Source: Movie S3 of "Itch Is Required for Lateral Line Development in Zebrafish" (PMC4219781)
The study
The authors use antisense morpholinos to knock down the zebrafish genes itcha and itchb, homologues of the human ubiquitin ligase ITCH, and examine early development, including the posterior lateral line. This sensory organ is built by the primordium, a group of about one hundred cells that normally travels along the body towards the tail.

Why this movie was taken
It is the itchb-morpholino example (MoB) in a time-lapse set that also has a control, a human ITCH mRNA-only and a morpholino plus ITCH mRNA embryo. The embryo is a live, anaesthetised cldnb:lynEGFP transgenic at about 30 hpf, embedded in agarose; p53 morpholino was routinely co-injected to limit toxicity. Green is membrane-tethered EGFP, which labels the primordium, neuromasts and interneuromast cells. The paper does not identify the large, dimmer cell outlines. Single panel; spinning-disk confocal stacks (1 µm steps) assembled in ImageJ. Stated length 60 min, one image every 3 min, but the file has 16 frames, so the exact frame interval is uncertain. No clock or scale bar is visible; body orientation is not labelled.

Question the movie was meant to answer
How do the primordium and its individual cells behave over time in an itchb-morpholino embryo?

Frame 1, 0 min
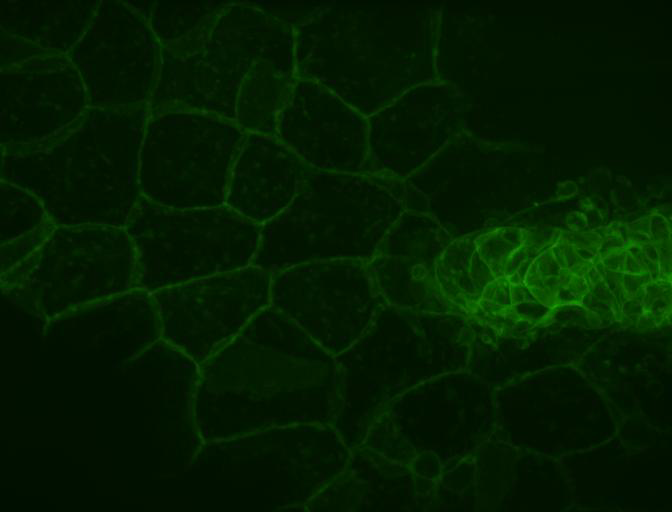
The posterior lateral line primordium is a cohesive cluster of about a hundred cells that normally crawls beneath the skin toward the tail. From other work, its leading cells follow a Cxcl12a track using the receptor Cxcr4b, while Cxcr7b at the rear removes the ligand and so keeps the guidance cue polarised. Behind the front, FGF signalling gathers cells into apically constricted rosettes that are later deposited as neuromasts. In human cells ITCH ubiquitinates CXCR4 and sends it for degradation, so losing itchb could plausibly disturb guidance. Whether that happens here is what the movie must test, and receptor levels are not visible.

At this moment the primordium is still a cohesive, densely packed tissue, its membranes outlined by lynEGFP. Membranes converge at several points, which suggests rosettes, although stacked cells overlapping in projection could look similar. The one end in view is probably the leading front, because in the similarly framed sibling embryos this end leads. Small rounded membrane bodies fringe both flanks, and one thin process runs along a margin to a looped tip. The siblings' flanks are almost free of such bodies, so these may be blebs or fragments of stressed or dying cells in this embryo. The large, dim polygonal cells are probably the overlying outer skin (periderm), which this transgene also labels (PMC7688310), and offer a reference for movement, which one frame cannot show.

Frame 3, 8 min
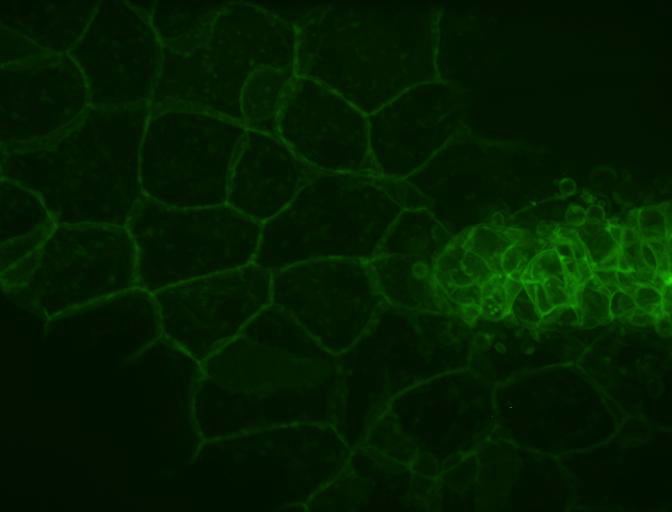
The primordium's cells are rearranging vigorously while the group as a whole stays almost in place. Against the nearly stationary skin outlines, its rounded end shifts by far less than a cell width. In other work, a wild-type primordium usually covers roughly a cell diameter in this time, so this hints at poor net migration, though the interval is short and its timing uncertain. Motility itself is not lost: near the end, the large arched outlines give way to smaller, differently angled contacts, and the earlier convergence points do not persist clearly, so stable rosettes look less certain. Changing overlap in projection may exaggerate this. Active cells without coordinated advance would fit weakened directional guidance, but the frames cannot show the cause.

By the lower margin, one cell now contains a cluster of bright puncta, possibly endocytic vesicles or engulfed debris. Several small bodies there now lie clear of the tissue, favouring shed fragments, whereas the looped process on the opposite flank stays put, its tip rounding up.

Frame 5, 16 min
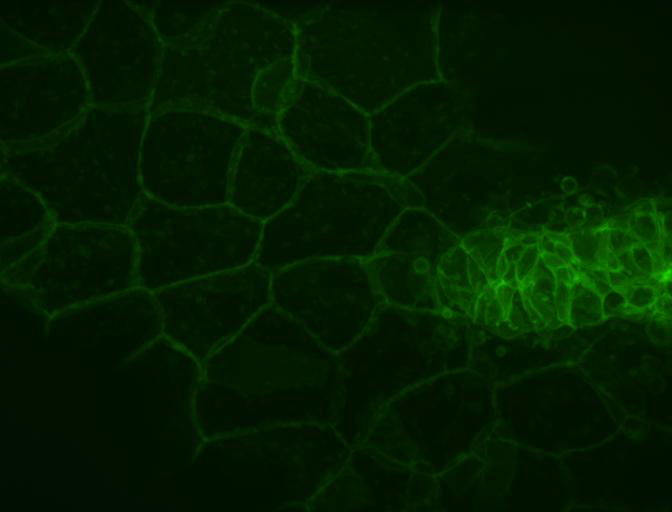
The primordium is still remodelling without advancing: its rounded end lies marginally farther from the stationary membrane body just beyond it, a change well under a cell width. Its cells keep exchanging or reshaping contacts. The broad arched outline near the end became more sharply peaked, then gave way to several slender cells lying across the long axis, with narrowed ends meeting in the middle. Such wedging could reflect apical constriction, but cells at different depths in the projection could mimic it.

A bright membrane focus farther along the primordium has persisted since the last note, so I would soften my doubt about rosettes: some organisation may survive. If so, stalled migration would not simply mean collapsed epithelial structure; weak guidance or poor traction remain possible causes.

The cell holding puncta passed through a rounded, ring-filled appearance and can no longer be identified, so its fate is open. A skin border now crosses the primordium's end sharply, supporting the overlying-skin interpretation.

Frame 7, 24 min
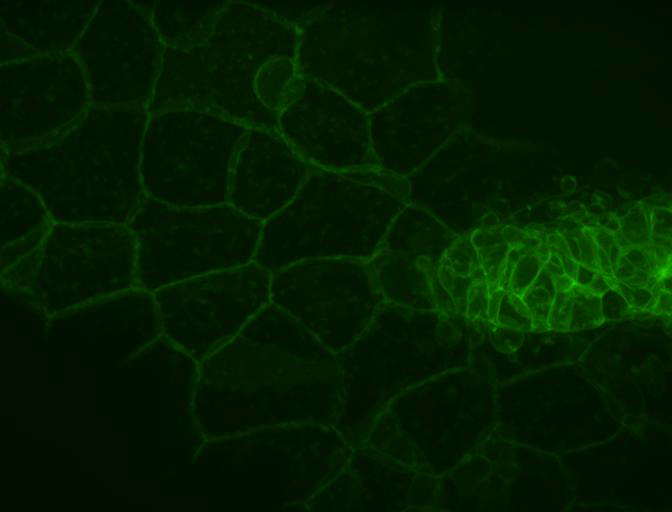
The primordium is still stalled while its cells remodel: against fixed skin junctions, its rounded end has not measurably advanced. Inside, the group of slender transverse cells has given way to a broad oval profile bordered by smaller, angled cells. Neighbour exchange, cell rounding or a different depth in the projection could explain this, and no division is visible within the primordium.

The bright focus deeper in the tissue persists, now with membranes radiating toward it. That strengthens the case for a surviving rosette and so for retained epithelial polarity, making lost directionality or traction likelier than wholesale tissue collapse.

The lower margin has become smoother, yet a rounded, membrane-bound body holding puncta has swollen outward from it over several minutes. Blebs on primordium cells form within seconds in other work (PMC7688310), so a protruding or dying cell is also possible. The body beyond the end keeps its place but is now pear-shaped with a stalk toward the tissue, so it may be attached.

Well ahead of the primordium, a skin cell that was irregular at the start has drawn in its edges and become a smooth sphere. This is probably mitotic rounding, which would mean that the skin is still proliferating while the primordium stalls.

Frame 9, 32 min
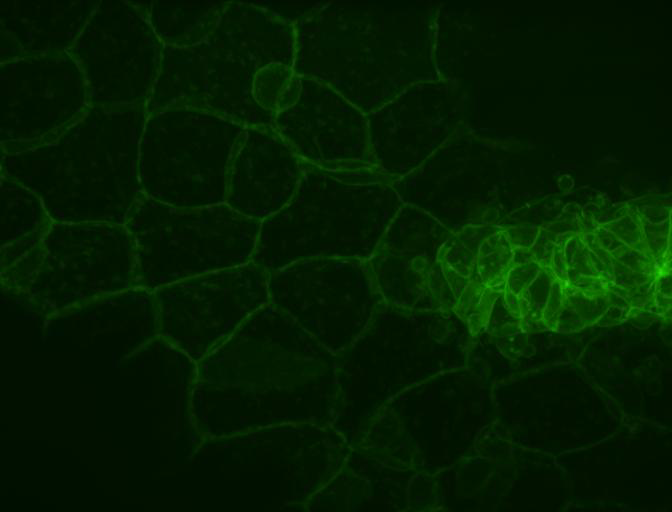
The primordium's cells keep changing shape around organising centres that do not travel, so the tissue looks active but anchored. The persistent focus now gathers more long membranes into a wheel, strengthening the case for a rosette, where cells are probably constricting their apices. A second, weaker convergence nearer the end has lasted through this interval, and both keep pace with the small drift of the skin. The cells therefore probably retain some epithelial polarity, which argues further against general tissue collapse.

The end itself has gone from rounded to oblique without gaining ground. Its upper corner holds position, while two cells taper toward the lower margin and the tissue pulls in beside them, suggesting local contraction or poorly coordinated protrusion rather than a unified advance.

The puncta-bearing body on the lower margin persists, with a smaller body beside it, making a brief bleb less likely. New puncta also lie in nearby cells, perhaps engulfed debris or endocytic vesicles; lynEGFP cannot distinguish these.

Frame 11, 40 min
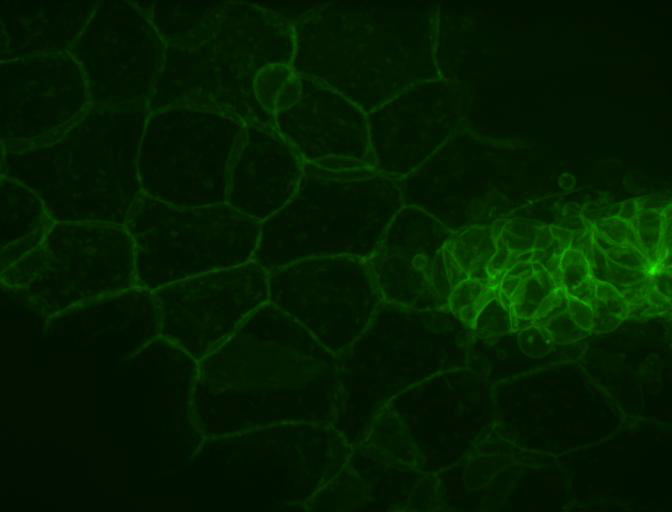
The primordium still does not advance, but its rosette tightens, so cells within the stalled tissue can probably still constrict their apices together. Long, curved membranes now run from the flanks into one compact bright focus, the clearest wheel so far. Over this interval the focus also moves steadily toward the visible end, by a fraction of a cell width against nearly still skin. That is the direction in which rosettes travel in the sibling embryos, but at roughly a third to half of their pace. The end itself gains no ground, so the rear may be creeping up behind a blocked front, although local compaction or a tilting apex would look alike.

Closer to the end, cells round up and shift around the second convergence, which persists. The two tapering cells at the lower corner give way to a rounded bulge, making the end blunter again. This local reshaping suggests that the edge cells remain contractile or protrusive without pulling the group forward.

A smooth sphere holding puncta sits on the lower margin, slightly farther along than before. If it is the earlier body, it has rounded up, as a dying cell or detaching fragment might.

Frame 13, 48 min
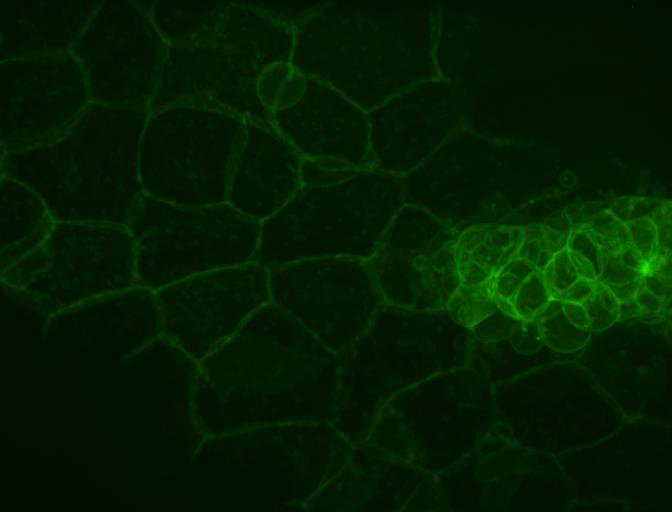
The stalled primordium now has several cells rounding up along its lower margin. One beside the puncta-bearing sphere grows steadily from a shallow arc to a nearly full dome, and a smaller bulge appears nearer the end. Growth over minutes is slow for a typical bleb, so whole cells are probably rounding. Mitotic rounding is a leading explanation: the dome is smooth, and about as wide as the round cells in the sibling primordia, some of which divide, and as the spherical skin cell ahead. No split is visible yet, so lost neighbour adhesion, early extrusion or morpholino toxicity remains possible.

At the end, a thin-walled protrusion swells forward from the upper part, about to where the front first stood, then loses its clear outline, while the dense cells behind it pull back slightly. The edge cells can therefore still protrude, but the protrusion does not draw the tissue after it. The rosette focus meanwhile continues toward the end by a fraction of a cell width against still skin. These opposing movements favour local shortening over collective advance. The focus stays compact, but fewer long membranes reach it and rounder profiles lie around it, perhaps because other depths dominate the projection.

The sphere keeps its puncta and its place against the tissue, so it has not detached.

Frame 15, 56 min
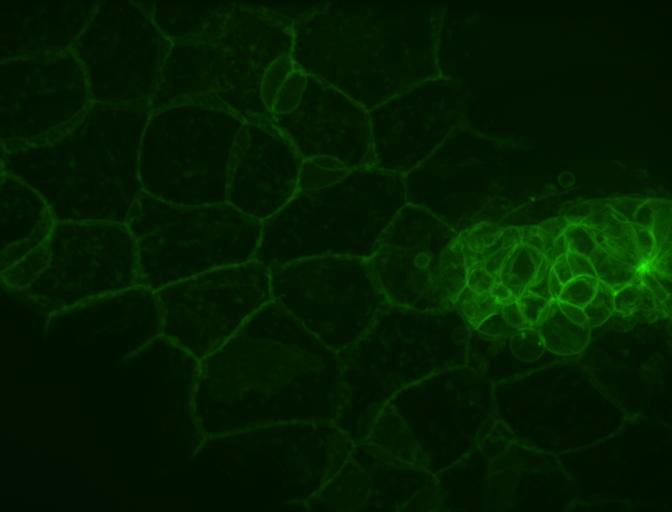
The primordium remains stalled but still remodelling, and its rosette persists. Long membranes again radiate into the focus, so their apparent loss at 48 min was probably brief or a matter of depth in the projection. The focus has nearly stopped moving relative to the skin, which argues against steady compaction.

Near the end, a large round profile enclosing smaller ones appears, then narrows into a tapered oval, so contacts are still changing. A faint, thin membrane fringe persists just beyond the end while the densely packed cells stay behind, probably protrusion without productive traction.

The large marginal dome has stopped growing and the smaller bulge has flattened, making progressive extrusion less likely. A mitotic cell would also hold a steady round shape, but the dome has not divided. The punctate sphere stays attached, and the body beyond the end is now a stalkless ring, perhaps detached.

In the skin ahead, the cell that had stayed spherical since about 24 min now lengthens into an oval, as a cell does on entering anaphase. Cell division thus seems to be proceeding in the skin, so a general arrest of the embryo is an unlikely reason for the stall.

Overall, motile cells with surviving rosette organisation lack net advance. This fits impaired guidance or traction, but does not establish a CXCR4 defect.

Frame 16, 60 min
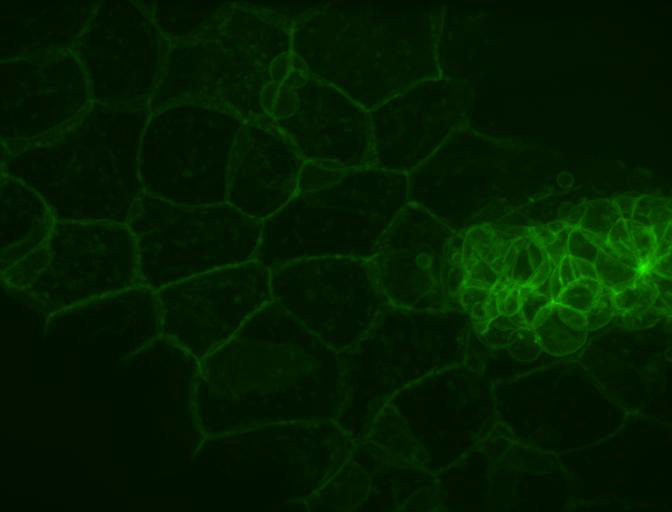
The primordium finishes the hour still stalled, with its rosette holding and its edge cells still changing shape. The main focus keeps its place against the skin, and more cell outlines now radiate into it. The flank beside it has changed from a smooth arc to separate lobes, through reshaping or a different depth in the projection. The second convergence sharpens where the large marginal cell narrows to a point between its neighbours, so that cell still belongs to the epithelium, weakening my extrusion reading further. It remains undivided, so mitotic rounding is not proven.

At the end, the upper corner rounds and draws back slightly behind its faint fringe, while the lower margin bulges again beside the attached punctate sphere. This bulging therefore fluctuates.

The skin cell ahead completes its change: the oval pinches into two equal round lobes, almost certainly cytokinesis. Skin cells in the control and rescue embryos divide with the same sequence, so this embryo can still carry a cell through mitosis while its primordium stays in place.

In other work, wild-type primordia travel roughly 80–90 µm in an hour (PMC11459259, PMC6704158), and the sibling primordia here advance by about one to one and a half times their own width. Here, organisation and motility outlast net migration, consistent with impaired guidance or traction; Cxcr4b involvement remains untested.

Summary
The primordium normally migrates as a polarised cohort: Cxcl12 signalling guides it while FGF signalling organises rosettes behind its front. Here its cells stayed cohesive and active but made no net advance, whereas the control, ITCH mRNA and rescue primordia each moved forward by about one to one and a half times their own width in the same number of frames. From 0 to 16 min cells changed contacts and shape while the visible end stayed within a fraction of a cell width of its start. By 32 min membranes converged into a wheel, probably a rosette of apically constricted cells, and this persisted to 60 min.

Between about 30 and 50 min the rosette focus crept toward the visible end, at roughly a third to half of the pace of sibling rosettes, then nearly stopped. At 44 min a thin-walled protrusion reached out from the end and faded, and by 60 min the dense cells lay less than one primordium-cell width behind their start, so the visible part shortened. Smooth domes swelled from one flank by 48 min and remained at 60 min, with no clear extrusion or division. A skin cell ahead rounded up and divided. The tissue thus kept its cohesion and probably some epithelial polarity, but did not turn cell activity into forward movement.

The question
The movie shows a stalled primordium whose cells keep remodelling, round up at the margin and retain at least one probable rosette. The visible end is probably the front, since the corresponding end leads in all three similarly framed siblings, and no strand of deposited cells lies beyond it. The end's slight retreat is not migration the other way, because the rosette moves in the normal direction. Migration in the rescue embryo supports loss of itchb as the cause, but with one embryo per condition it cannot prove it. Nor does the movie separate impaired guidance from poor traction or toxicity. In other work, knocking down cxcr4b, cxcr7 or sdf1a also stalls the primordium (PMC1847803), so a stall alone does not say which way the pathway changed. Cxcr4b was not observed. Uncertain timing and scale prevent a reliable absolute speed.

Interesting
1. A skin cell divides while the primordium stalls. It is irregular at 0 min, spherical from about 24 to 52 min, oval at 56 min and two equal lobes at 60 min. Confidence is high, because skin cells in the control and rescue embryos show the same sequence. The embryo is therefore not generally arrested. A histone reporter would confirm it.

2. The rosette approaches a front that does not advance. The rear may still be creeping forward behind a blocked front, or contraction may shorten the tissue. I am fairly sure of the movement, but not of its cause, because apical tilt could shift the focus. Nuclear tracking in three dimensions, with myosin and Cxcr4b-activity reporters, would separate these.

3. Small membrane bodies fringe the flanks at 0 min but hardly occur in the siblings. In other work, primordia that lose contact with the skin replace lamellipodia with blebs and stop (PMC7688310), so poor traction is a possible link, with low confidence; cell fragments after toxicity could look alike. The large domes of 48 min are different: they match, in size and smoothness, round cells in sibling primordia, some of which divide, so they may be cells in mitosis. Annexin V, a caspase reporter, actin and histone imaging would distinguish dying, blebbing and dividing cells; an itchb mutant would test morpholino toxicity.

